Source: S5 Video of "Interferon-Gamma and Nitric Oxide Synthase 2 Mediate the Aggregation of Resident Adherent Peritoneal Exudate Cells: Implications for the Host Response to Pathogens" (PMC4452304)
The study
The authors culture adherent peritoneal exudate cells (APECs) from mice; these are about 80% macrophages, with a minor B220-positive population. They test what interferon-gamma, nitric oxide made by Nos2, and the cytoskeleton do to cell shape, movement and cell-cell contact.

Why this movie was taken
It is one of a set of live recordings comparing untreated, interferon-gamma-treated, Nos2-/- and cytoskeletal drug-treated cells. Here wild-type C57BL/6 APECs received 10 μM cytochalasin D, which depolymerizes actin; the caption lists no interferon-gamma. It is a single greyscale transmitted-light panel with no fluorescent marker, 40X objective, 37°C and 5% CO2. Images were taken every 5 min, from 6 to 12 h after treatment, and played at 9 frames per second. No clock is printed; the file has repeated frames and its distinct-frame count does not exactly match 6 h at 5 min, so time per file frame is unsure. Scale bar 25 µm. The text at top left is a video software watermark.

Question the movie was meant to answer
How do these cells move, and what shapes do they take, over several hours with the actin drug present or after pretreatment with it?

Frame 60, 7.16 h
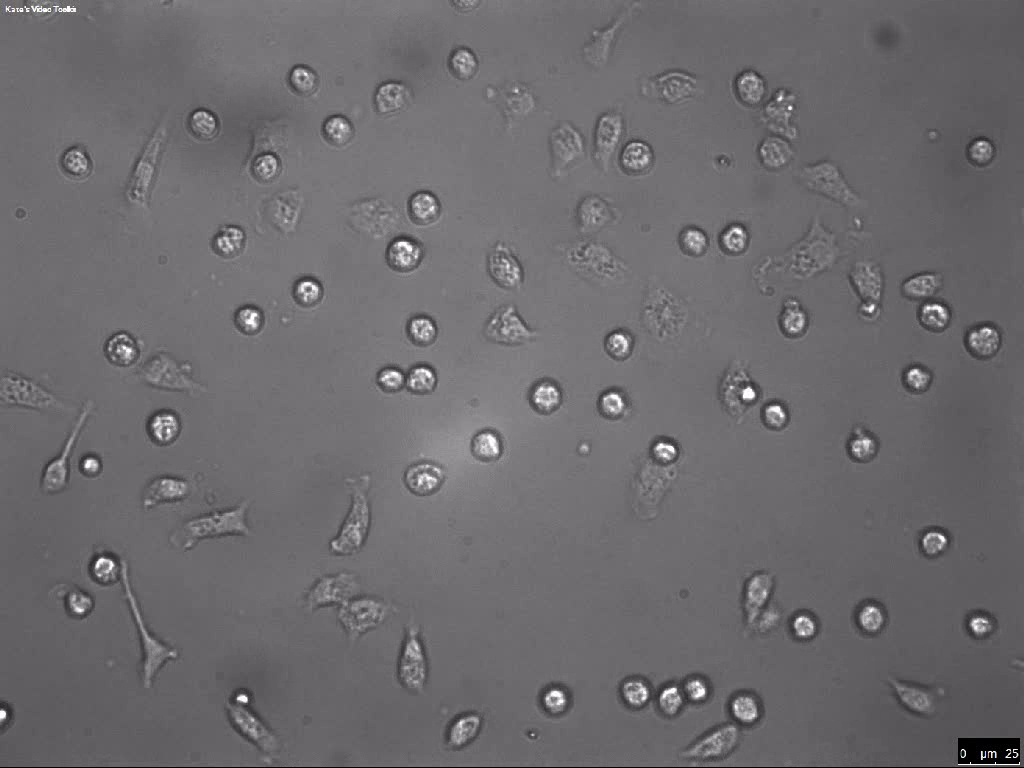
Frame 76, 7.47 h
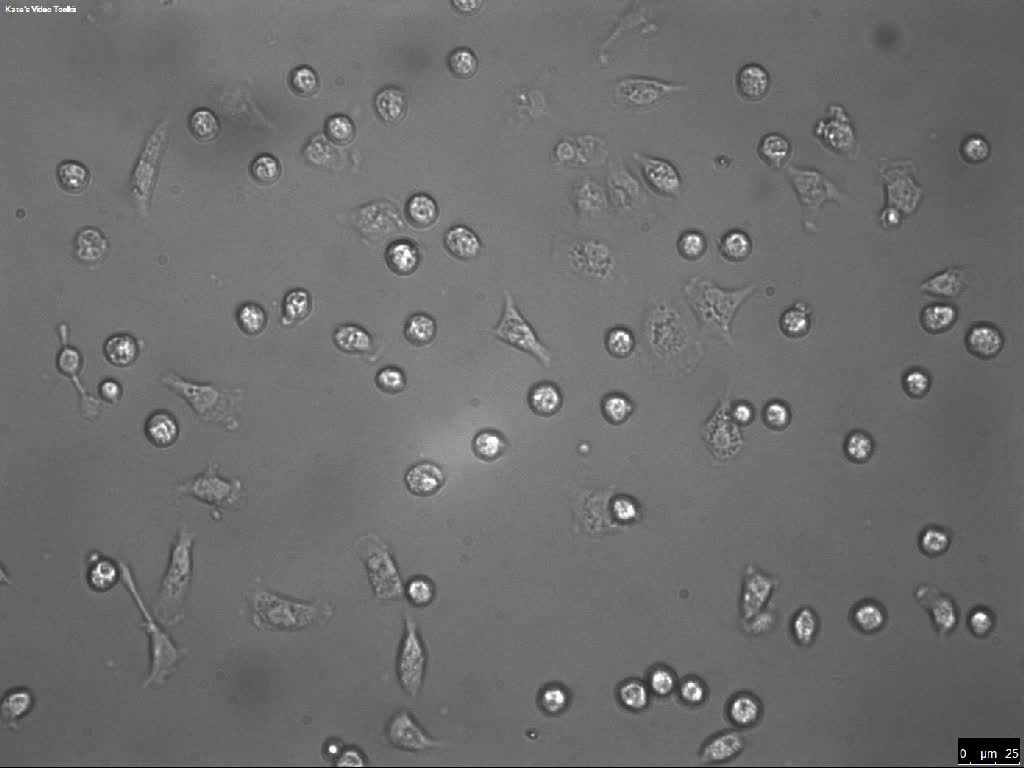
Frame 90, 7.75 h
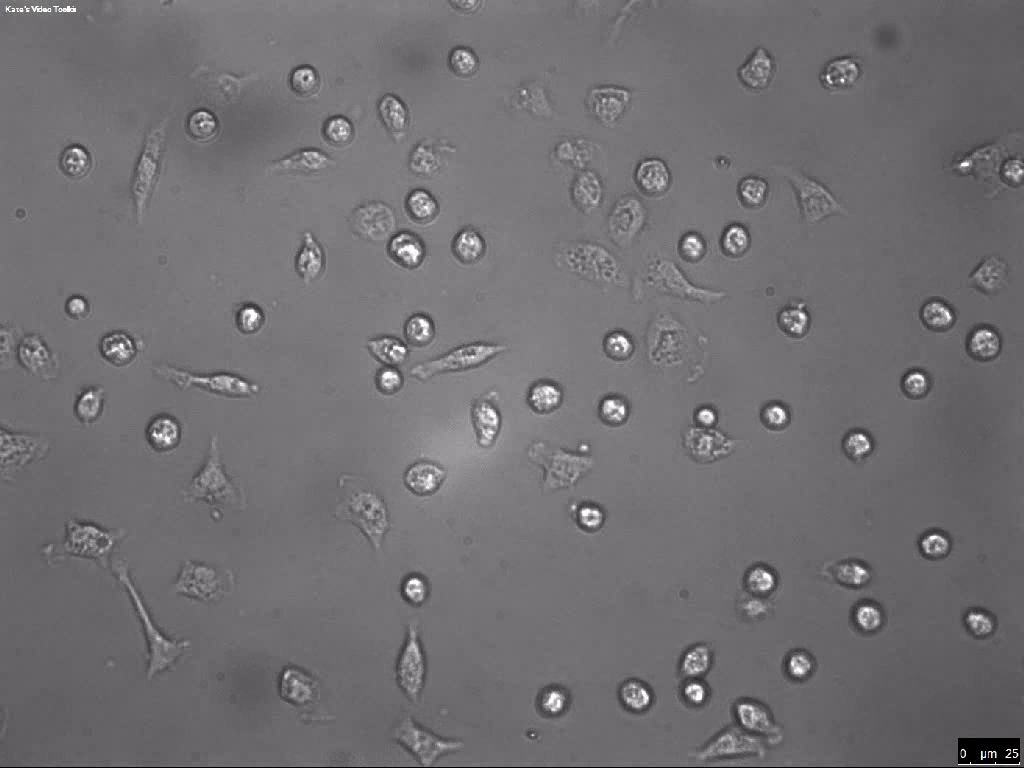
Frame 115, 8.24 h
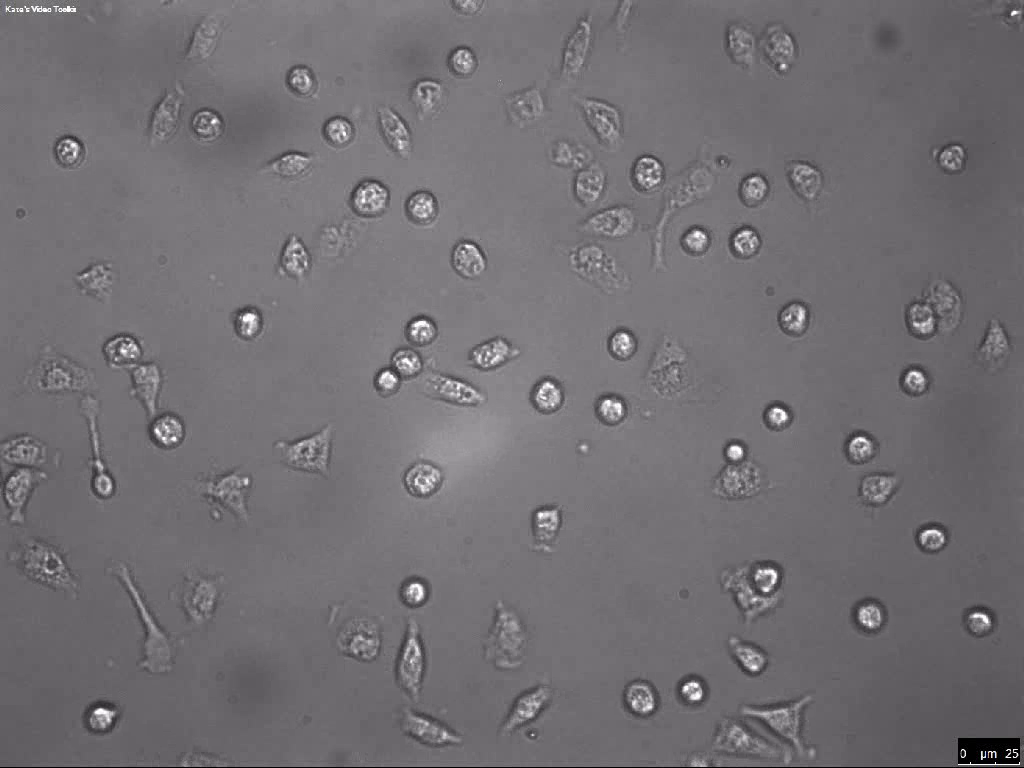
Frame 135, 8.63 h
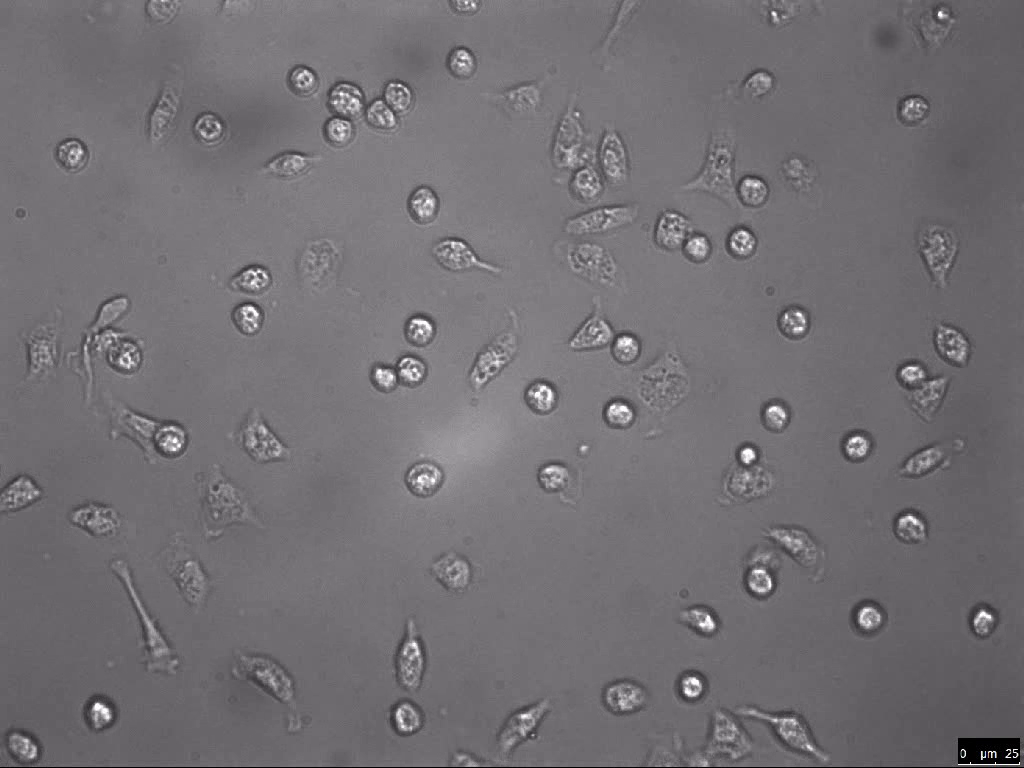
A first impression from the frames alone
One cell swings out and back to the same adhesion spot about eleven times, mostly alternating direction. Seen: from about 7 to 10.9 h the cell extends one way, is drawn back to one fixed spot, usually extends the other way and is drawn back again; by 11.39 h it rests there as a sphere. Several returns (9.88, 10.41, 10.86 h) take only one or two acquisitions, and the cell ends round on its own tail tip. Known: migrating cells usually release the rear or lose polarity, without keeping one adhesion site through many fronts. Inference: a long-lived adhesion plus cortical or elastic tension outlasts weak fronts, and each recoil may reset polarity so that the next front forms on the opposite side. Partial actin capping could weaken fronts more than the old adhesion, but a sticky patch on the substrate would give the same result.

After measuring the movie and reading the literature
One tethered immune cell keeps reversing across its anchor
One mouse peritoneal cell kept one end stuck at the same spot for a whole recording and made about fifteen trips away from it, leaving on the opposite side in 13 of 14 successive trips; why it reverses is not settled.

Some tests this claim needs could not be run: no marker for adhesion, actin or myosin, no matched untreated film at 6-12 h, and no view of the bare substrate. Cause is therefore untested; what follows concerns one cell.

Most crawling cells release their rear. This one, at the left of the field, keeps one end at the same spot, within about 2 µm, while the rest makes about fifteen trips away and back. The observation is real, although it begins at the first frame and has more trips than the first reader listed. The field does not drift, the site is occupied in all 111 distinct images, and the stalk can be followed through crowded frames. The cell finally rounds up on the old anchor point.

Thirteen of fourteen successive trips turn by more than 90 degrees, and the last eleven alternate strictly; shuffled directions rarely do so (p 0.0002). The endpoints were read by eye, the cell was picked for being striking, and round neighbours limit it mostly to one axis. Timing is irregular.

The first reader proposed that recoil to an old adhesion resets polarity. Part of this holds: at least five returns show no new front at the anchor, and one takes a single acquisition over some 40 µm or more. But in eight of fifteen trips a flat fan opens at the stuck end while the body is still away, and in six it is there just before the return. In other cases it was resorbed and the body was still out in the next image. So both ends can form a front, and recoil is not the whole story. Nor is the fan: it does not significantly predict the return (p 0.085 at best), and reversal follows seven of eight returns without a wide anchor. What makes the sides alternate is open.

No comparable cell was found in S3, S4 or S6, where elongated cells are as common; S1 and S2 segment too poorly to count. Nothing can be attributed to cytochalasin from one cell, and the paper says cells were pretreated before tracking. A sticky patch could hold the tail.

The paper uses S5 for average velocity only; supplementary Fig. D could not be opened. The nearest paper I opened models melanoma lamellipodia that oscillate out of phase; long unretracted tails are known in Rho-deficient macrophages. What remains new is one example combining a fixed tail with alternating trips. Imaging actin and adhesions every 10-20 s, with a myosin inhibitor and matched vehicle films, would decide.

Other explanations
1. First reader's account (old adhesion plus recoil that resets polarity), about 30%. For: abrupt returns without a fan (idx 2-3, 6-7, 31-32, 70-71, 89-90), reversal after 7/8 returns without a wide anchor. Against: a fan already open at the anchor in 8/15 excursions before the body is back.
2. Sticky patch on the substrate, as cause of the adhesion only, about 25% (compatible with either account). The site is never empty in 111/111, so it cannot be excluded; neighbours came close without sticking. Does not explain alternation.
3. Steric geometry: fixed round cells up-right and right leave mostly an up-down axis. Likely contributor to turns near 180°; the order of sides survives shuffling of the same directions.
4. Cytochalasin effect, about 15%, untestable: one cell, no matched vehicle film, and the Fig 8 legend says cells were pretreated for 6 h before tracking, so drug presence while filming is unclear.
5. Cells taking turns, drift or splicing, about 3%: continuous stalk, constant sphere size, drift at most 0.1 px.
6. Unusual cell type: sphere area at the 18th-33rd percentile of round cells; open.

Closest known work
Nearest opened: PMC5436877, a model of melanoma cells on post arrays in which lamellipodia at opposite ends oscillate out of phase, with ECM feedback; more Rho contraction favours oscillation. Same: two ends, repeated reversal. Different: no single fixed anchor with the body crossing it.
PMC4848558 (opened): monocytes; its introduction cites RhoA/RhoB-null macrophages with severely impaired tail retraction and very long tails. Same: myeloid, rear not released. Different: no return to a fixed site or alternation in the passages read.
Not opened, abstracts only: PMC3808352, PMC9630475 (neutrophil uropod-retraction defects); PMC10014943 (Rac/Rho/paxillin migration model). PMC4215254 was unavailable.
Left as new: a single example of alternating excursions through one fixed point on an unpatterned surface, 15 excursions in 1 cell. The search covered open papers only.

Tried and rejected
My earlier draft said the fan precedes return in at least five cycles and makes the reversal; checking image by image showed three clear fans were resorbed first, no significant link with return, and reversal without a fan, so that claim is withdrawn. A first pivot detector gave mostly round-cell pairs outside S5 and was replaced. Other S5 tip hits (116,178; 134,562; 146,322) were a stationary spindle or passing cells. Automatic far-end angles were spoiled by touching neighbours, so endpoints were read by eye. No regular period in the start times. A check gave no output.

